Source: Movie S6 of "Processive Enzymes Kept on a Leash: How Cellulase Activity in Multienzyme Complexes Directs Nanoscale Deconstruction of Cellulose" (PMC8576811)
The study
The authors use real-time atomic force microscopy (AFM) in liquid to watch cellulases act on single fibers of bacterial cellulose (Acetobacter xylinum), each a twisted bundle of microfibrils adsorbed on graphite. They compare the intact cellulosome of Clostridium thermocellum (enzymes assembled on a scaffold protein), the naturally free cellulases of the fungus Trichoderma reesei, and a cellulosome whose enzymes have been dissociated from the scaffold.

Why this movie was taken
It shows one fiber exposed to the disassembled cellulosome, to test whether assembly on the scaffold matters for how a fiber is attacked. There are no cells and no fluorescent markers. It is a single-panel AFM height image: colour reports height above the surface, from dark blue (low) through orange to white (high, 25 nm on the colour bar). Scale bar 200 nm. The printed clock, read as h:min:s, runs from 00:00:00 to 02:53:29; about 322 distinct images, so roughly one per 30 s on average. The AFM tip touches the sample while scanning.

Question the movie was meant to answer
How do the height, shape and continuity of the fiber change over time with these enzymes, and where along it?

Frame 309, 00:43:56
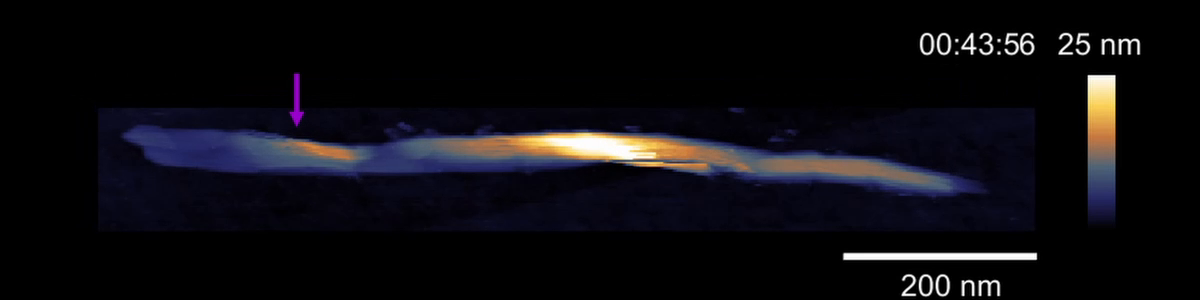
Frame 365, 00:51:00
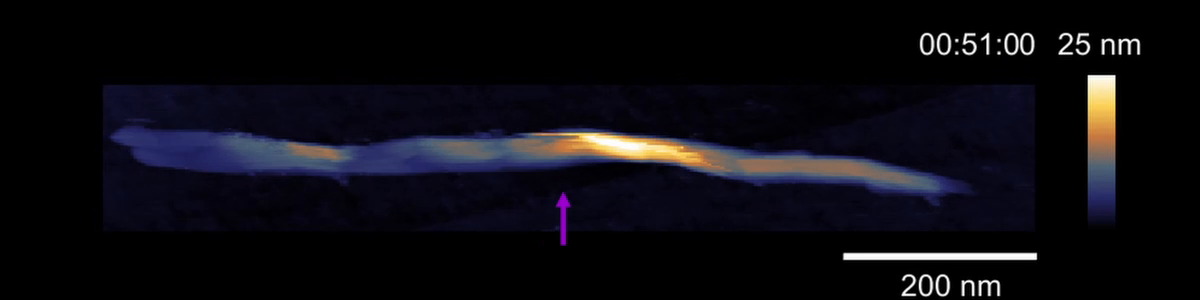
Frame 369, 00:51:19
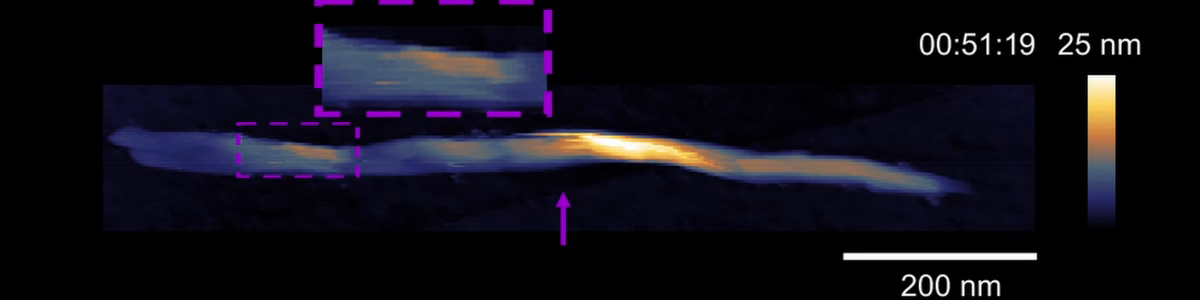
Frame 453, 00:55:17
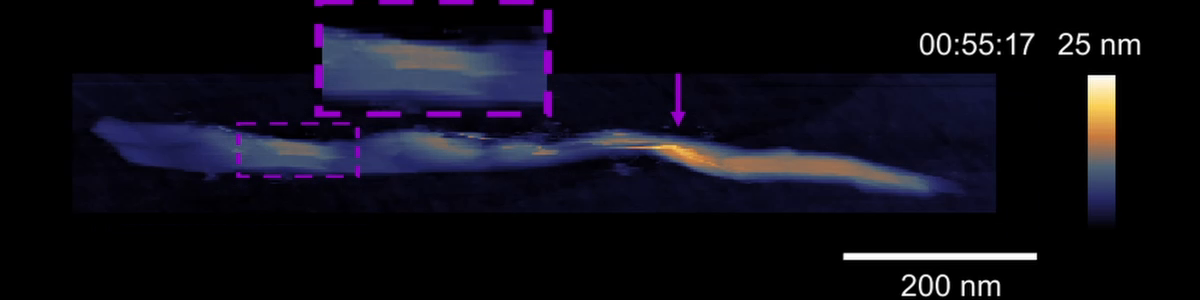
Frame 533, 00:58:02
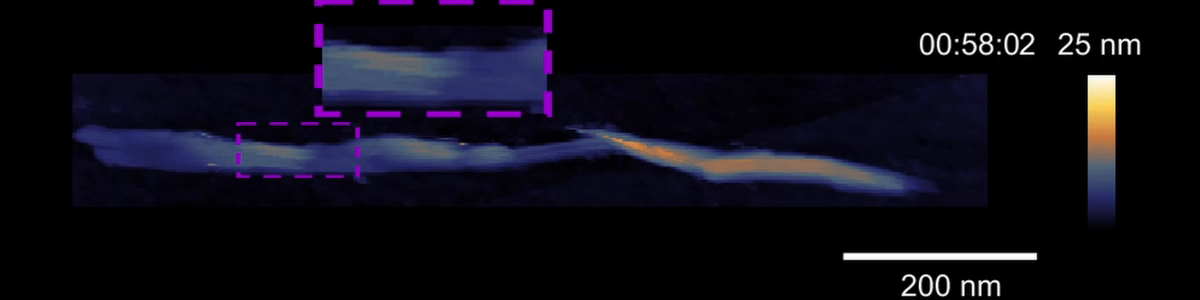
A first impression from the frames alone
The early frayed and resealed slit lies where the fiber breaks more than 100 minutes later. Seen: a lengthwise slit and loose strand open on the crest's thin-end flank from about 00:36 and are clear at 00:43:56 and 00:47:20. By 00:51 this flank is smooth again. If the shared image drift (roughly 50 nm, judged from both fiber ends) is removed, the slit overlaps the place where the kink forms at 00:55:35 and where the fiber parts at about 02:31. Inference: the strand may have settled back without regaining full cohesion, leaving a latent flaw that set the kink and the cut site. The notes treated the reclosed slit as weaker evidence of attack and did not link it to the break. A pre-existing twist crossover there could explain both events without causation.

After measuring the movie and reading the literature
Early slit overlies, but did not become, break
In one fiber, a loose strand split from the crest within about 15 nm (measured along the fiber) of where the fiber broke nearly two hours later, but the strand did not heal: it was stripped away within minutes, and the break came in a different, lower ribbon that already had a thin spot there.

First, the limit: this is one slit and one break in one fiber. Whether early fraying predicts a break cannot be tested from these movies, and no cause is shown.

A cellulose fiber is a bundle of fibrils twisted together, so what an AFM shows at one position may be several layers. The first reader saw a slit in the crest at about 00:36-00:47, saw it vanish by 00:51, and noted that the fiber broke at the same place near 02:31.

The place holds up. The image drifts by about 55 px (57 nm); the graphite step and the thin end agree. After correction the slit spans x 555-657, the kink forms near 600, and the gap opens at 600-620: within about 15 nm along the fiber. The slit is real: 14 of 14 images against 0 of 59 before. Its stepped edges suggest the tip was moving a loose strand.

The 'resealing' is wrong. Height where the strand lay falls from 19 nm to 4.5 nm at 00:51 and zero by about 00:55. The flank turned smooth because the strand had gone. What parted later was a ribbon 4-5 nm high, about 20 nm to the side. A flaw in a vanished strand cannot set that break.

The ribbon has its own thin spot. Its lowest point lies at x 595-620 in 9 of 9 images once bare, about 88 min before the break, and in 57 of 60 up to frame 800. Against this, the spot is only about 1 nm deep, and the minimum later moves to 570-594 (40 of 45 images) and is back in only 15 of 30 just before the break. It marks the site to 20-30 nm, not exactly. The narrowest twist node lies ~90 nm away and did not part.

The paper says most of this: an unstable top fiber torn away after about 60 min (Fig. S16) and a late event at an internal defect. Its time plots of this region start after the slit. Enzyme-free fibers stayed unchanged in 2 of 2 examples (Fig. S11), so the tip alone is unlikely.

Chance remains a strong rival: a random site falls within 40 nm of the slit's centre about 9% of the time, frayed stretches at x 430-540 did not become the break, and the match was noticed afterwards. One of four other movies shows a stripped strand and a later break within 25-45 nm. What would decide: many fibers, fray and break mapped blind, with tip-force controls.

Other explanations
1. Latent flaw in a re-settled strand (first reader), about 4%. For: overlap within ~15 nm along the fiber. Against: strand gone by 00:55; it lay ~20 nm aside of the ribbon that broke.
2. Shared cause (a ribbon bend strains the bundle above, later sets the break), about 20%; compatible with the best explanation. For: 9 of 9 images at first exposure; similar arrangement in si_005. Against: ribbon hidden before about 01:00; minimum wanders later.
3. Coincidence along one axis, about 50%; also compatible. The slit covers 12% of the 823 px contour; a random site lies within 40 nm of its centre about 9% of the time. Three fray episodes were detected before frame 601: x 550-657, 470-540, and 430-500 with 550-590; the 430-540 stretches did not become the break. The site was picked after the fact.
4. Pre-existing twist crossover there, about 7%. Against: the narrowest node at frame 1 is x 700-720 (area 221 against 491 at x 620), ~90 nm away; it thinned late without parting.
5. Tip contributed to the slit or stripping, about 40%. For: scan-line-stepped edges; authors' 'torn away'. Against: 2 of 2 enzyme-free fibers unchanged after 60-90 min of scanning (Fig. S11), so the tip alone is unlikely.
6. Display or drift artefact, under 3%: 14 of 14 against 0 of 59 images, none in control segment, two agreeing registrations.

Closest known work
Nearest: PMC8576811, the source (opened, passages and figures): same fiber; reports loss of the unstable top fiber and the break at an internal defect. Left as new: only the slit, its fate, and its position relative to the break.
PMC13010264 (opened, passages): same model cellulose; twists, ends and bends are softer, cellulases peel bundles into fibrils; no test of early fraying against later break position in what I read.
PMC9968341 (opened, passages): amorphous and inner-broken regions as breakpoints in plant microfibrils; pre-existing defects, not early fraying.
PMC4828794 (not opened, abstract opening only): AFM of microfibrils peeling under an exoglucanase.
PMC4666858 (not opened, abstract opening only): fibers break at dislocations, cellulase binding there; far larger scale.

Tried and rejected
Texture correlation as sole registration: weak, wrong on frame 1. Resealing: rejected by height in the strand zone. Twist node as break site: ~90 nm away. Ridge trace on a fixed path could fake a dip at a path jump, so repeated with a free search and counted per image. Valley detector in si_005 is contaminated by insets: only frames 343-397 used, constant hit at x 719 ignored; the step-blob check failed at frames 681 and 741 because an inset covered it. Detector on si_006: hits in every sampled frame and false zero heights at the fiber edge, so discarded.

